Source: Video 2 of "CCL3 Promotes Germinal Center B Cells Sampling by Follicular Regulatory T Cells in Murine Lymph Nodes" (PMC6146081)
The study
The authors use two-photon microscopy of mouse lymph nodes to test whether the chemokine CCL3, made by germinal centre (GC) B cells, affects their interactions with follicular T cells, including follicular regulatory T cells (Tfr).

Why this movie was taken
It is an intravital recording of an inguinal lymph node 8 days after immunization with DEL-OVA. The Foxp3-DTR recipient received tdTomato regulatory T cells, its own were transiently depleted with diphtheria toxin, and two kinds of antigen-specific HyHEL10 B cells were then transferred. Red: Tfr cells. Cyan: CCL3+/+ (WT) B cells expressing CFP. Green: CCL3-/- B cells expressing GFP. Orange: autofluorescent cells. The key also lists yellow lines (Tfr tracks inside GCs), magenta lines (Tfr tracks outside GCs) and a gray surface (GC volume, defined from the CFP B cells). One 3D-rendered 180 µm z-stack in a box, seen from different angles; stacks every 20-25 s; printed clock 00:00:00 to 00:30:00 (hh:mm:ss). Scale bar 100 µm.

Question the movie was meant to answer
Where do Tfr cells move relative to the GC, and how do they encounter B cells with and without CCL3 there?

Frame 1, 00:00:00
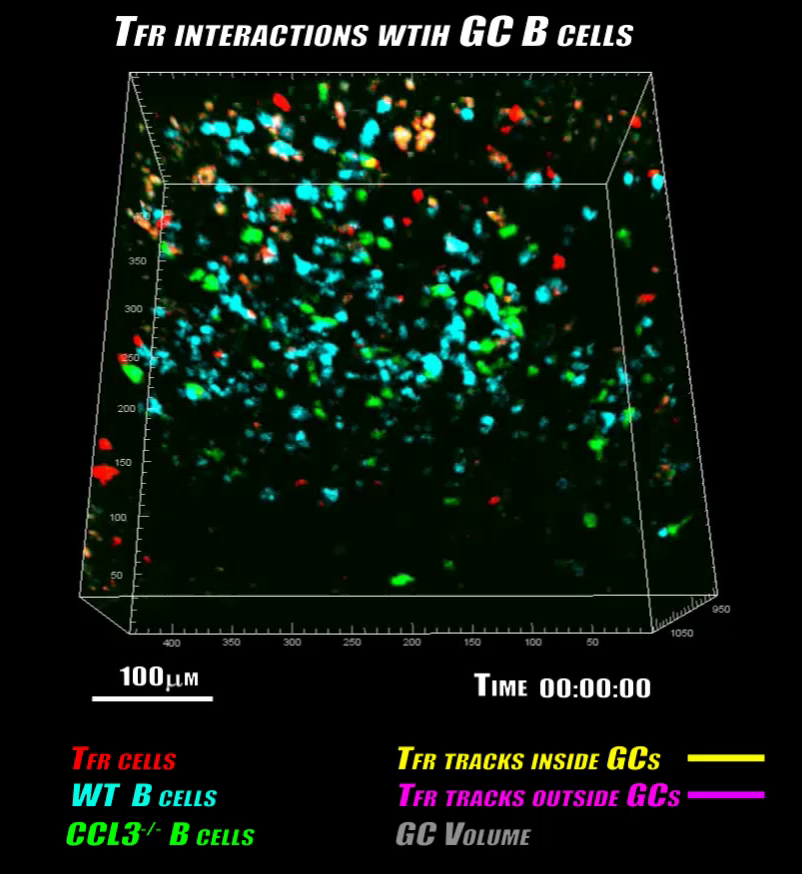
Eight days after DEL-OVA immunization, HyHEL10 B cells have built a germinal centre in this lymph node: CFP-labelled wild-type cells form a broad, dense cluster with sparser cells around it. GFP-labelled CCL3-/- cells are intermixed with them, so lacking CCL3 has not excluded these cells from the response, and both genotypes share one environment.

In a GC, B cells proliferate, mutate their receptors and compete for antigen and T-cell help. Follicular helper T cells supply that help, while Tfr cells, Foxp3+ cells that enter follicles, restrain or tune the reaction. Other work shows that CCL3 attracts cells bearing CCR1 or CCR5, so a CCL3-producing B cell could draw a Tfr cell to itself over short range. The mixed GC tests this, since each Tfr cell can meet both kinds of B cell.

The tdTomato+ regulatory cells are far fewer than the B cells. Many lie around the cluster, with only a few small ones among the B cells, which fits a mainly peripheral population that samples the GC sparingly. tdTomato alone marks regulatory T cells; calling them Tfr rests on location. The clumped autofluorescent cells are probably macrophages. Apparent contacts may be overlaps in depth, and one time point cannot show movement or preference.

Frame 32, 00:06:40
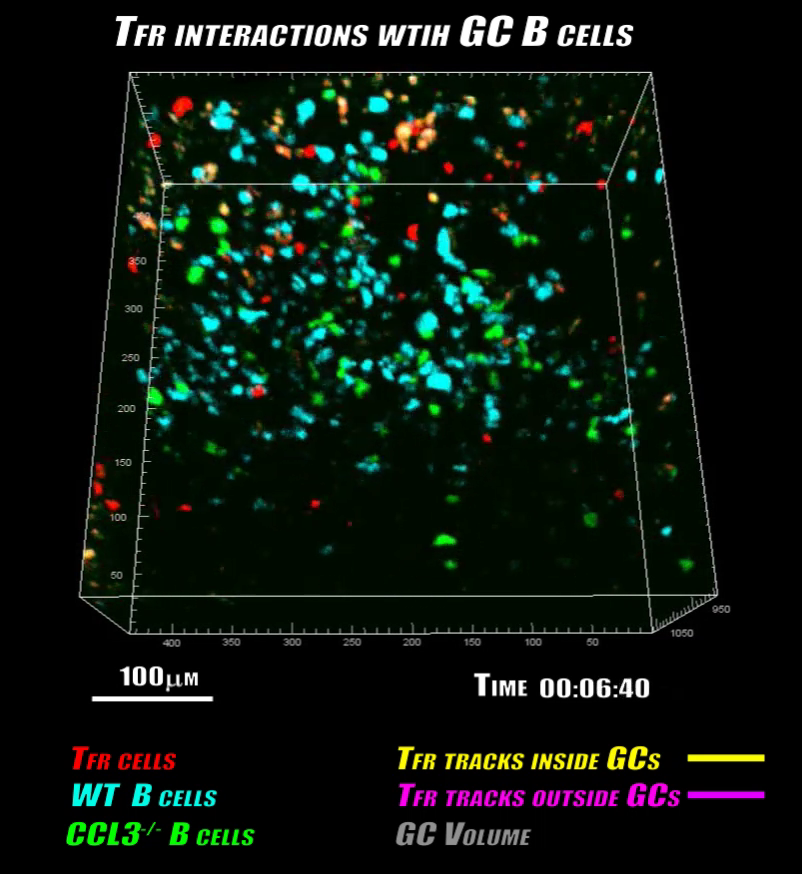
The germinal centre is holding its position while the cells inside it keep moving. The clumped autofluorescent cells stay almost fixed, so the shifting lymphocytes reflect migration rather than tissue drift. Wild-type and CCL3-/- B cells both rearrange within minutes: a tight group of CCL3-/- cells at one flank loosens, and a few wild-type cells look elongated, as crawling cells do. The genotypes remain intermixed, so nothing here suggests that losing CCL3 immobilizes or expels a B cell.

The regulatory T cells also change position between samples. Most still lie around the cluster, but several appear among the B cells or at its edge, including one near the border that shifts little over the last minute. This fits a patrolling population that samples many B cells briefly, probably steered by CXCL13 and other follicular cues as well as any local CCL3. Without tracks, entry into the GC and lasting contact cannot be separated from cells passing at different depths, so no preference can be read yet.

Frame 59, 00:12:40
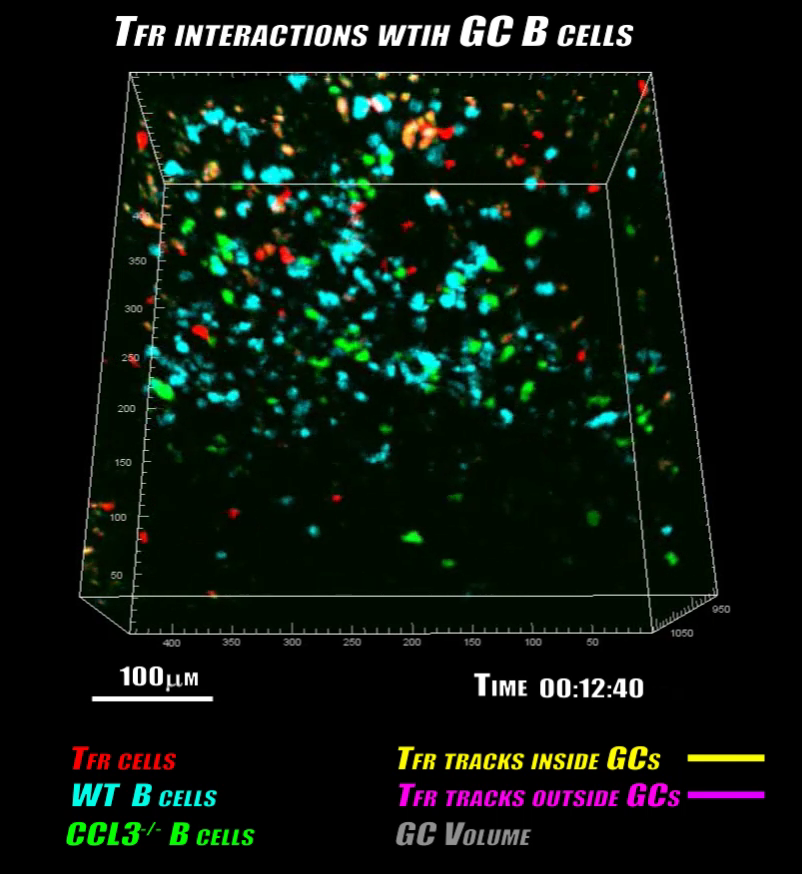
Regulatory T cells are crawling across the B-cell area as well as around it, at uneven speed. The cell that lingered near the border at the last time point can be followed for the whole six minutes: it climbs among or over the B cells, slows for about a minute after 08:00, then moves on, switching between rounded and elongated shapes. Its net projected displacement of roughly 60-80 µm averages about 10-13 µm/min, typical of a crawling T cell, so its slowing looks like a brief pause rather than arrest. From about 12:00 it lies against or over a small CCL3-/- B cell and is still touching it at 12:40, so it may be scanning that cell, although its depth is unknown and it could be gliding above or below the germinal centre.

Other regulatory cells pass through the B-cell area on its far side, or come and go beside the nearly fixed autofluorescent clump. Wild-type B cells gather into a bright group that then loosens, while CCL3-/- cells also rearrange nearby. Tfr cells therefore come near both genotypes, but projected overlap cannot prove contact, and no bias toward CCL3-producing cells is evident.

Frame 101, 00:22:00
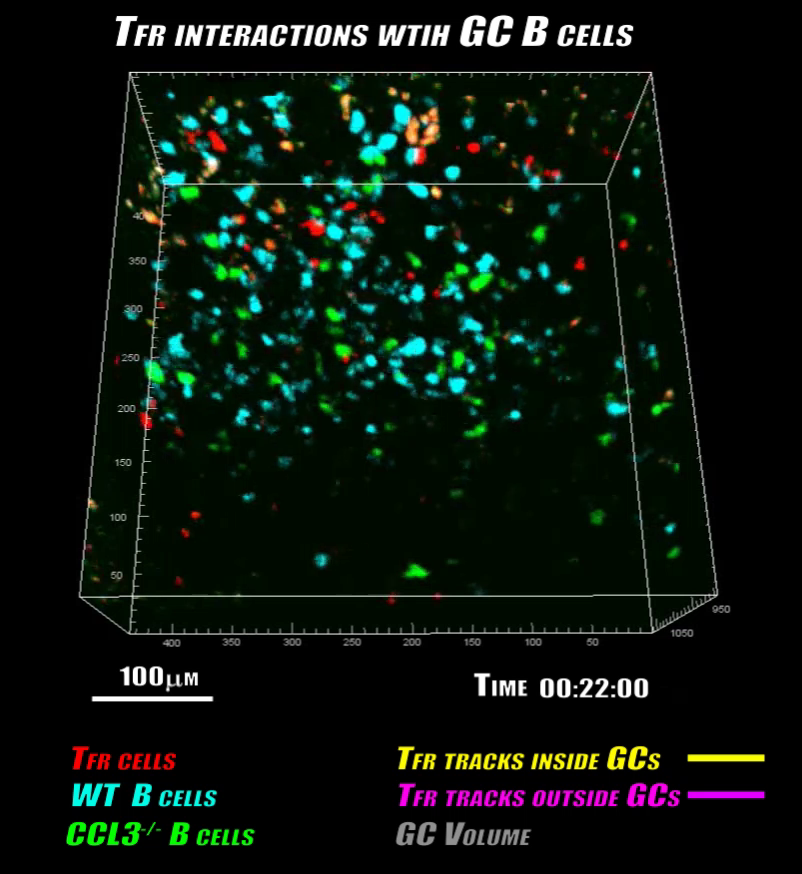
One regulatory T cell passes from a CCL3-/- B cell to wild-type B cells along a single continuous path, so a Tfr cell can come against both genotypes within minutes. The flank cell followed since 06:40 stays beside or over the same small CCL3-/- B cell until about 14:20, over two minutes in all. It then lies against one wild-type B cell from about 14:40 and against a larger one until about 18:00, when it overlaps it completely and fades from view, perhaps by moving deeper.

In the upper part of the B-cell area, two regulatory cells crowd around a fixed autofluorescent cell until about 18:40, then move off it, so this lingering may be contact with a macrophage rather than B-cell scanning. A smaller regulatory cell sits beside a CCL3-/- B cell from about 21:20 to 22:00. The regulatory cells as a group do not clearly slow compared with the previous interval.

Wild-type B cells disperse from the tight groups seen earlier, so these were probably transient crowding. Well outside the cluster, one CCL3-/- B cell creeps about 25-30 µm while another barely moves, so losing CCL3 does not abolish motility. Pauses could reflect adhesion, local chemokines or simple crowding; these few projected encounters cannot isolate CCL3's effect.

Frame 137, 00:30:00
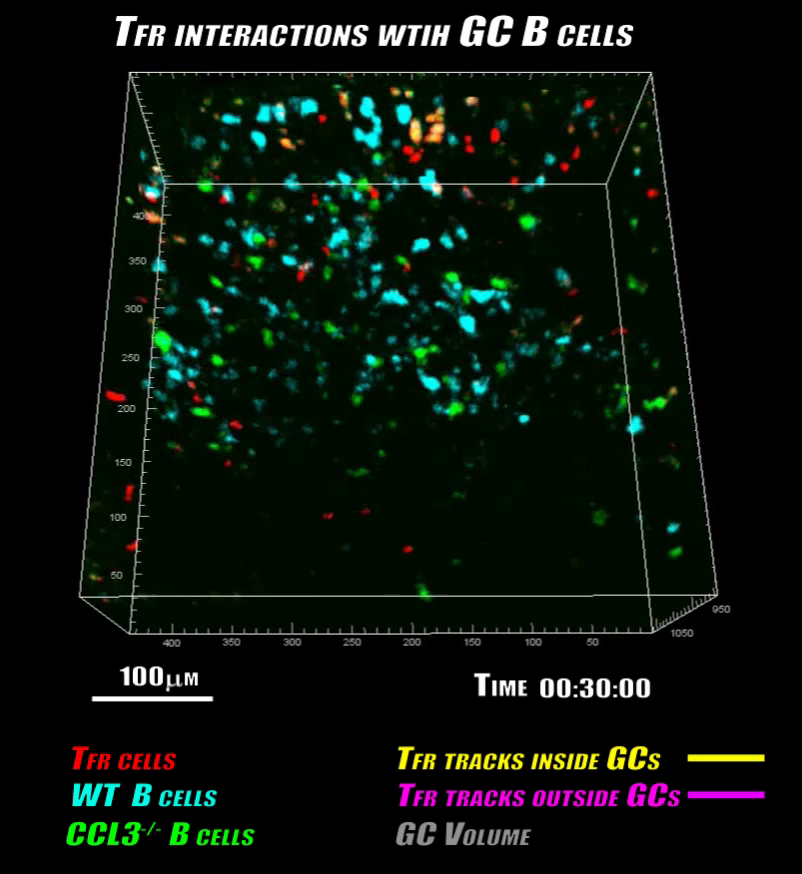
Regulatory T cells keep meeting B cells of both genotypes, sometimes together. In the upper B-cell area, the small regulatory cell sits between a CCL3-/- and a wild-type B cell from about 22:40 to 24:00; the CCL3-/- cell then moves off, while the wild-type cell stays against it until about 25:00. A larger regulatory cell joins, their identities blur as they merge, and from about 26:40 one overlaps wild-type signal almost until 30:00, an apparent contact of about three minutes. At the flank, a regulatory cell lies against a CCL3-/- B cell from 25:40 to 28:00 and has separated by 28:20, more than two minutes later. That resembles the earlier wild-type encounters, so B-cell CCL3 is probably not essential for an encounter, though neighbouring wild-type cells could supply it.

Many regulatory cells still crawl outside the B-cell cluster, including several near and beyond the autofluorescent clump. The sparser B cells at 30:00 probably reflect weaker detection rather than sudden cell loss, because B cells of both genotypes, tdTomato and autofluorescence all drop together in the last step after a slow fade. With no tracks or GC surface displayed yet, contact frequency and duration cannot be compared between genotypes.

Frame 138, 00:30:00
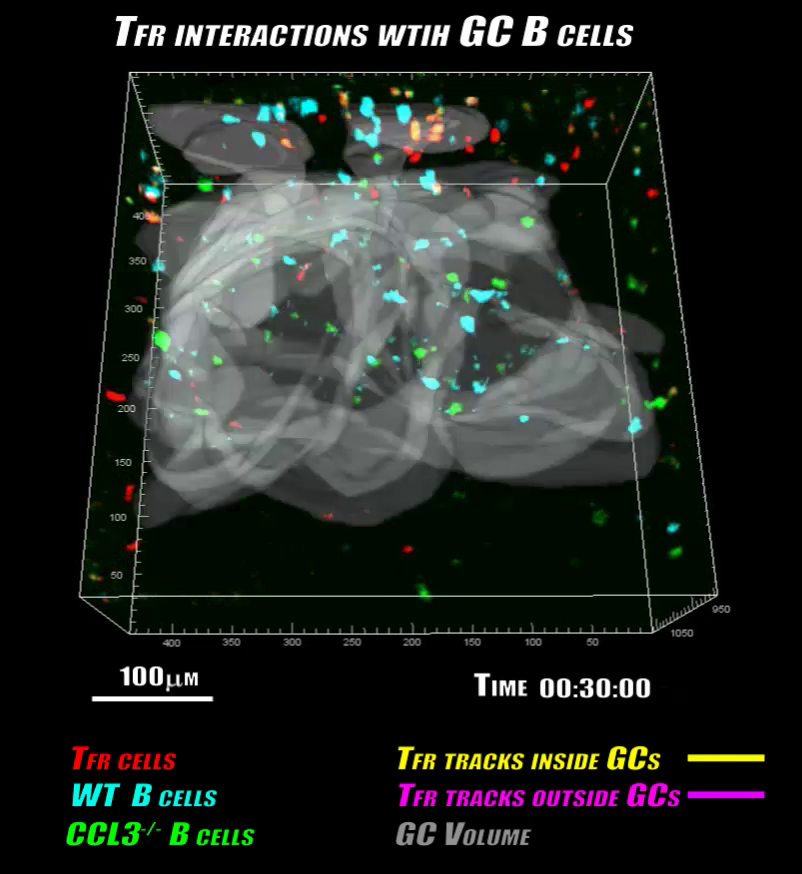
No biological time passes here; the clock stays at 00:30:00 while the GC volume is added, so B cells that look dimmer or missing are veiled by the surface, not lost. The germinal centre now appears as a broad, lobed compartment several hundred micrometres wide, with smaller lobes on its far side. Such an outline probably reflects uneven clustering of B cells in the follicle, or neighbouring GCs that abut.

Because wild-type cells define this volume, their enrichment in it is built in. More informative is that many CCL3-/- B cells project within it too, so they share the GC niche, while scattered cells of both genotypes lie outside. The lowest quarter of the outline covers an area where few B cells of either genotype were detected during the recording, so the border there is less certain.

The regulatory pair in the upper part and several cells at the flank project within the outline, but this does not show that they are inside, because they may lie above or below the volume. Many others lie beyond it, as expected if GC access is limited. Without tracks, their routes remain unknown.

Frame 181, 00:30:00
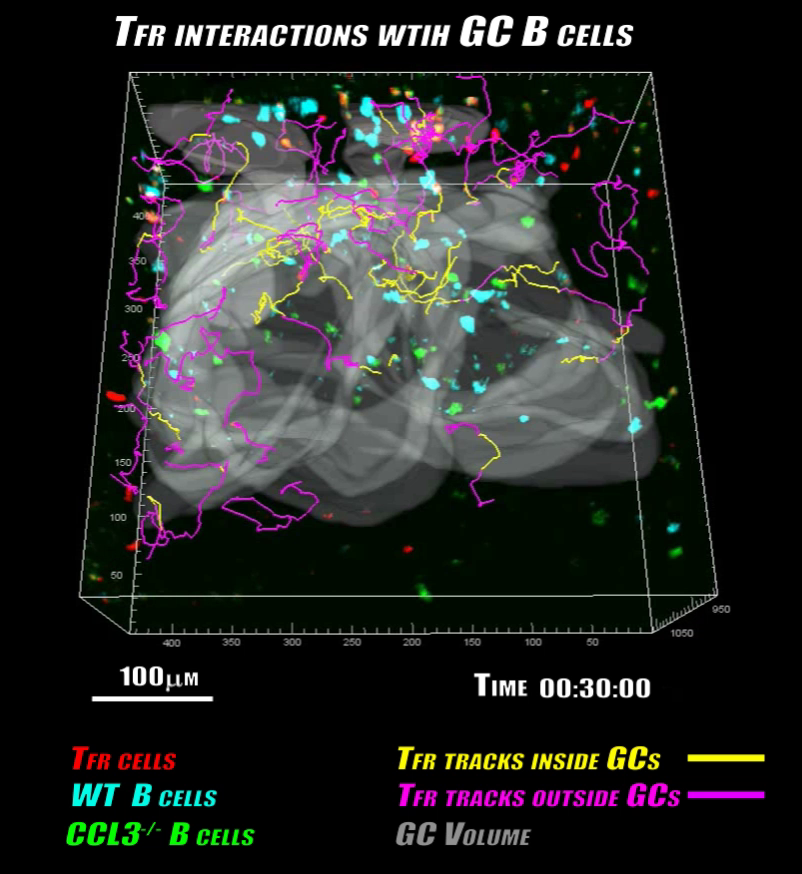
Regulatory T cells patrol mainly outside the germinal centre and make limited excursions into it, as the added tracks summarize for the recording; inside segments make up only about a fifth of the drawn path. The clock stays at 00:30:00. Several paths change from outside to inside classification along their length. Near the lower edge, one is outside at both ends and inside between, so that cell dipped into the GC and left again. The border is therefore permeable, although the lines do not show direction or time.

The flank cell followed from 06:40 to 18:00 matches a path classed as outside throughout. The flank cell seen against a CCL3-/- B cell, and the larger upper cell at 30:00, also sit on outside paths. Their apparent B-cell contacts therefore probably did not occur within this GC volume.

Inside paths concentrate in the upper GC, many short and winding, fitting local scanning. They become about sixfold sparser in the middle, where B cells are as densely detected, so Tfr use is uneven. In the lowest part B cells are barely detected either, so few paths there mean little. Adhesion, chemokines or crowding could each cause the clustering. Outside, some cells roam widely, while tangled paths near the autofluorescent clump, which tdTomato+ cells repeatedly touched, suggest confinement, perhaps by macrophage contact. Tracks alone do not measure contacts or CCL3's effect.

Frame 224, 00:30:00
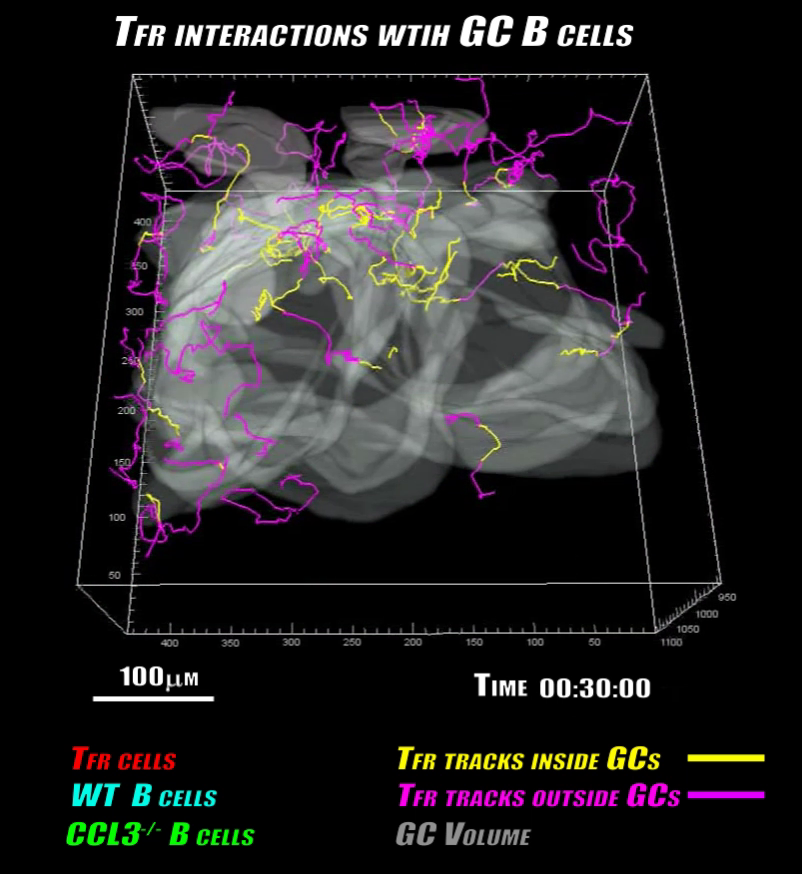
No biological time passes here: the B cells, regulatory cells and autofluorescent cells are hidden, not lost, leaving the tracks and GC volume at 00:30:00. The same pattern stands out more clearly. Tfr cells use the GC unevenly, with short, winding inside paths bunched in its upper part and much of the interior and lower part barely visited. Outside paths surround it, and several join inside segments, supporting a permeable border. Tfr cells therefore probably scan B cells locally in a few regions instead of sweeping the whole GC, although local detection and the approximate B-cell-defined boundary could also shape this map.

The dense tangle at the far lobe coincides with the now hidden autofluorescent clump, so I should qualify my suggestion of macrophage confinement: some of those paths could be tracking errors on autofluorescence. With both B-cell genotypes hidden, this view shows where Tfr cells travelled but cannot show whether CCL3 guided them.

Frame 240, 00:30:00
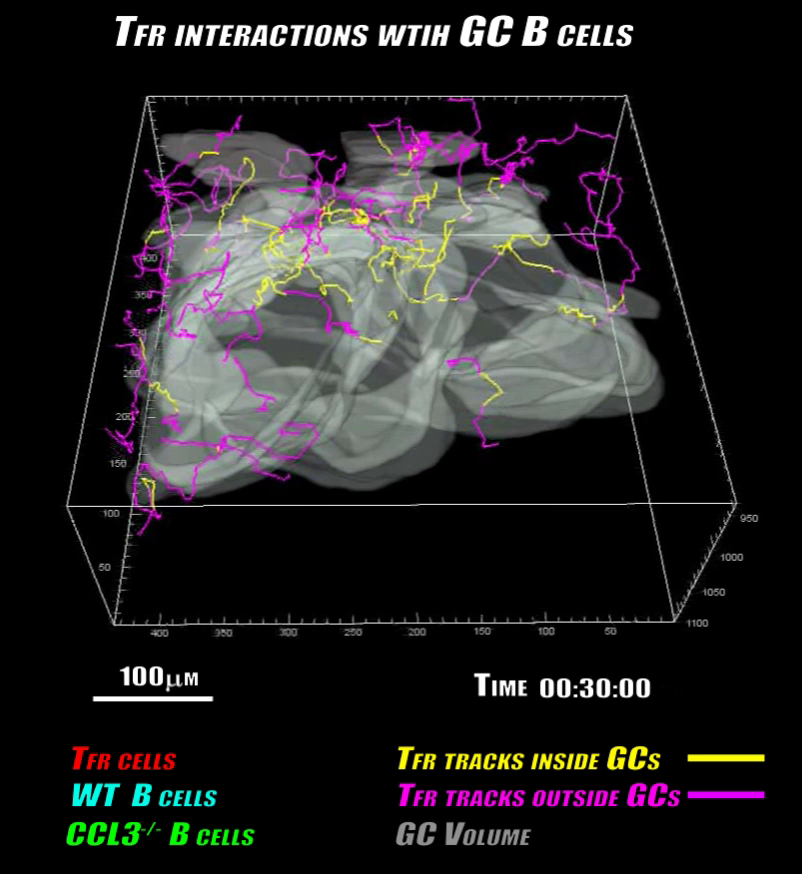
No biological time passes here; the clock stays at 00:30:00 and only the viewing angle tilts, so no cell has moved. The changed angle strengthens the picture of uneven Tfr access. Inside paths stay bunched in the upper GC, so this clustering is not just an accident of the previous viewpoint. Several outside paths near one lower flank shift relative to the GC outline and now overlie more of its body, as expected if those cells crawled at a different depth, over or under the GC rather than through it.

Between the upper cluster and the opposite flank, inside and outside segments appear joined end to end across a recess between lobes. Some Tfr cells may therefore leave one lobe and enter another, though segments from different cells could also meet there. Such repeated crossing would let a few Tfr cells sample several B-cell neighbourhoods, but with B cells hidden, CCL3's role remains untested.

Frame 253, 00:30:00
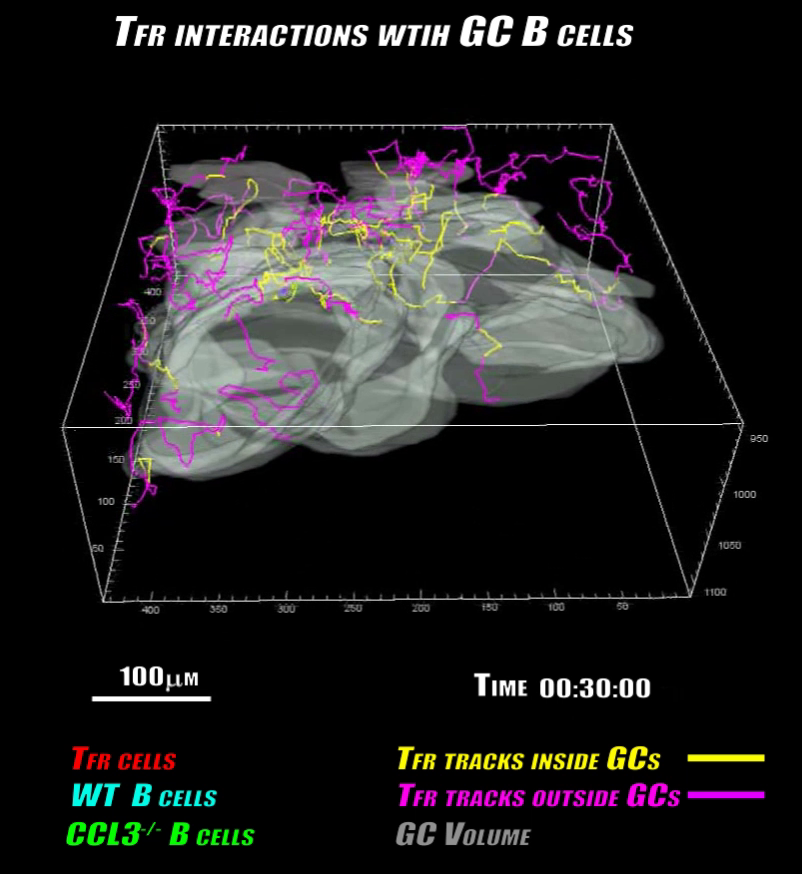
No biological time passes here; the clock stays at 00:30:00 and the view only tilts further toward the side, so no cell has moved. The tilt does strengthen the case that Tfr cells cross the GC border. The outside-inside-outside path near the lower edge stays joined as the angle changes, as does the link from the upper cluster across the recess toward the opposite flank. Chance overlaps at different depths would tend to slide apart, so one cell crossing between lobes now looks more likely, though a tracking swap remains possible.

Some outside paths, including the looping one at the lower flank, now overlie the GC lobe more centrally, supporting a different depth. Another still projects across the lobe's hollow, so some "outside" Tfr cells may occupy B-cell-poor pockets rather than distant tissue. Inside paths remain concentrated in the upper GC. CCL3's part in this uneven access remains untested.

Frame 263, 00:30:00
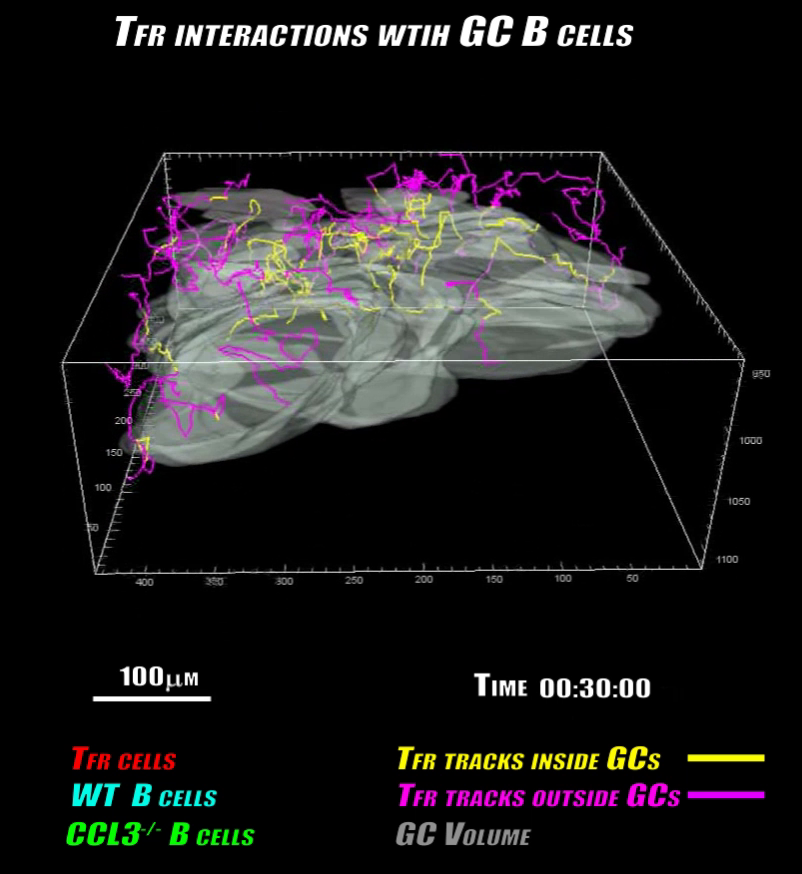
No biological time passes here; the clock stays at 00:30:00 and the view only tilts further toward the side, so no cell has moved. Many Tfr paths of both classes now gather toward the upper rim of the GC, with few over the part of its body nearest the viewer. Because this oblique view mixes depth with position along the GC, it does not show how deep the Tfr cells went; the empty area may simply be the sparsely tracked lower GC seen from the front.

Where outside and inside paths overlapped in the upper cluster, some now slide apart, so some of these cells passed above or below one another instead of sharing the same B-cell neighbourhood. The outside-inside-outside path near the lower edge still stays joined, which further supports border crossing. The looping outside path remains projected over the lobe's hollow, so a B-cell-poor pocket is still possible but unproven. Whether CCL3 shapes this distribution cannot be read with the B cells hidden.

